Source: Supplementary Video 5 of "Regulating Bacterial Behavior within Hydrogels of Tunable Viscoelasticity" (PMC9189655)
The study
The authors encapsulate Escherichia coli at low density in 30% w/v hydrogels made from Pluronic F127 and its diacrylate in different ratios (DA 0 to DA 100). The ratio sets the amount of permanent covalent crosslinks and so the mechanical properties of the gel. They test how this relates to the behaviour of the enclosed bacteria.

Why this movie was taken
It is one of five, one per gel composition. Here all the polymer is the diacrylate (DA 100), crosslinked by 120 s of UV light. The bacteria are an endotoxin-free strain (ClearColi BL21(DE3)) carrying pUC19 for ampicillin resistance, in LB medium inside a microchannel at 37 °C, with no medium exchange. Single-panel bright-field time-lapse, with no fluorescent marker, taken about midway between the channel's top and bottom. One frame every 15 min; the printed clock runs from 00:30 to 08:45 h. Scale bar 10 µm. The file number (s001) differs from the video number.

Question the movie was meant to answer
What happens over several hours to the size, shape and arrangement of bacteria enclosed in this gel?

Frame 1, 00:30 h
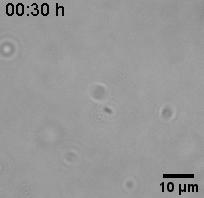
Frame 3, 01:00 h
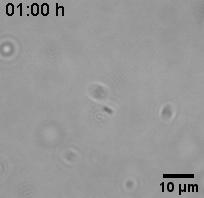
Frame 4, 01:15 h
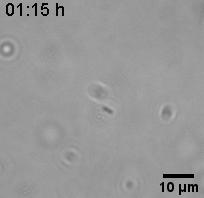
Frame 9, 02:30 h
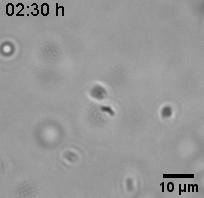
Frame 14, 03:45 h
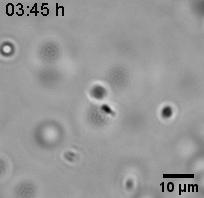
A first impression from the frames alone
A smooth bow turns into a sharp kink within one frame interval. Seen: the rod is straight to about 01:45, gently arched at 02:00-02:15, and sharply bent and thicker near its middle at 02:30. Inference: this looks like two steps, with a continuous elastic bend of one growing rod under end load, followed by a sudden hinge. The step is faster than the roughly 1.5 h doubling time, so growth alone would not give it. Stored bending energy may be released when the septum is cut and the daughters can pivot. If so, cytokinesis triggers the change from file to packed cluster, and gel stiffness only supplies the load.

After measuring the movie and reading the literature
Trapped growing bacteria bow before they fold
In stiff gels, all four in-focus bacteria examined curved gently before folding or zigzagging; the authors already mark this moment as "buckling", and whether cell division triggers it could not be tested.

The trigger cannot be tested from these files: there is no division marker, no z-stack, no division-blocked control, and frames are 15 minutes apart. What can be checked is the shape change itself.

A single E. coli cell in the most crosslinked gel grows from about 2.4 to 5.4 µm in an hour and a half. It bows from about 01:45, and by 02:30 is bent near its middle. This is not drift or a splice.

The word "sudden" needs correcting. The angle between the halves climbs steadily, 14, 19, 29, 33° by one method and 17, 22, 33, 42° by another, with no jump at the frame in question, and the preference for a kink over an arc is weak. In that interval the ends do come about half a micrometre closer at all five thresholds, while the middle darkens. That suggests overlap or tilt. But it is not a general rule: only 1 of 3 measured rods shortens clearly at its fold frame, and the DA 50 rod lengthens there.

A bow before the fold or zigzag is seen in 4 of 4 in-focus rods in the three stiffer gels, three measured and one by eye. Three make a single fold and one a zigzag. In DA 25 and DA 0, 0 of 2 chains make a single fold. These are few cells in fields chosen by the authors.

The reader argued that growth is too slow to make the fold in 15 minutes. That does not hold: with fixed ends, growth at the measured rate would take a hinged rod from 29° to about 65° in one frame (geometric inference). The same model overshoots the observed 33-42° and gives no shortening, so it is not a full account either.

Septum cutting as the trigger stays open. A mid-body notch before folding is seen in 1 of 4 rods; none is clear in DA 100. Soft-gel chains lengthen without a sharp hinge, so division alone is not sufficient. The nearest outside precedent is septation followed by rapid buckling-like repositioning on agarose (PMC5856753).

The source paper already reports the event. Supplementary Figure S5 prints this very rod at 02:15 "before" and 02:30 "after" buckling, and associates the contrast change with growth in z; text and Figure 2d give onset times. What is left is a small remark: in these four rods, visible bending begins about 30-60 minutes before the fold, so scored onset may be the second visible stage.

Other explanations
1. Septum cutting triggers a hinge (the reader's idea), about 30%, untested.
For: break near mid-length in the main rod; a mid-body notch one or two frames before folding in 1 of 4 rods, by eye; E. coli on agarose repositions rapidly after septation (PMC5856753).
Against: no clear notch by eye before the DA 100 fold; no step in angle in DA 100; 2 of 2 soft-gel chains lengthen well beyond one cell without a sharp single hinge, so division alone is not sufficient.

2. Continuous buckling with no separate trigger, about 50%.
For: steady rise in angle; geometry gives large changes per frame.
Against: end-to-end drop in DA 100, and overshoot of the fixed-end model.

3. Out-of-plane tilt or overlap as a contributor, about 75%, not exclusive of 1 and 2.
For: shorter projection with higher contrast; the authors associate the contrast change with growth in z (Figure S5).
Against as sole cause: a bow comes first, and DA 75 shows a clear in-plane L shape. No z-stack, so untested.

4. Drift, splice or focus artefact, under 3%: drift is negligible and the order recurs in separate movies.

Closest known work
Nearest: PMC9189655 (source; opened). Same rod, same frames, called buckling. Left as new: only the remark that a bow comes about 30-60 min before the scored frame (4 of 4 rods in DA 50-100).

Nearest outside it: PMC5856753 (opened). E. coli on agarose; after septation daughters held at their old poles elongate toward each other, which favours buckling and triggers "rapid reciprocal repositioning". Same: growth load, septation, quick reorientation. Differs: surface adhesion supplies the load, not a 3D gel.

PMC13506060 (opened at passages): chains in liquid crystals grow straight, then develop sharply localised buckles. Differs: nematic fluid, long chains.

PMC2818839 (opened at passages): E. coli daughters slide side by side after first fission on agar, depending on substrate. Differs: surface, not embedded.

PMC4999543 (abstract only): fast mechanical daughter separation in Actinobacteria; different mechanism and phylum.

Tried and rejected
A step in bend angle at 02:15->02:30 in DA 100: looked for by two methods and not found, although the same measurement finds a larger change in DA 75 (33->57°). End-to-end shortening as a general sign of the fold: 1 of 3 rods at the fold frame, so dropped. A strictly stiffer-is-earlier order in these movies: not held, since Figure S5 marks DA 75 at 02:45, later than DA 50 at 02:30. Flexible tanh-curve fit: overfitted, crashed on DA 50, not used; its axial brightness profiles are not used as septum evidence either way. Contrast gain alone is not specific to the fold: other colonies darken too. Drift, splice and duplicates: none found.

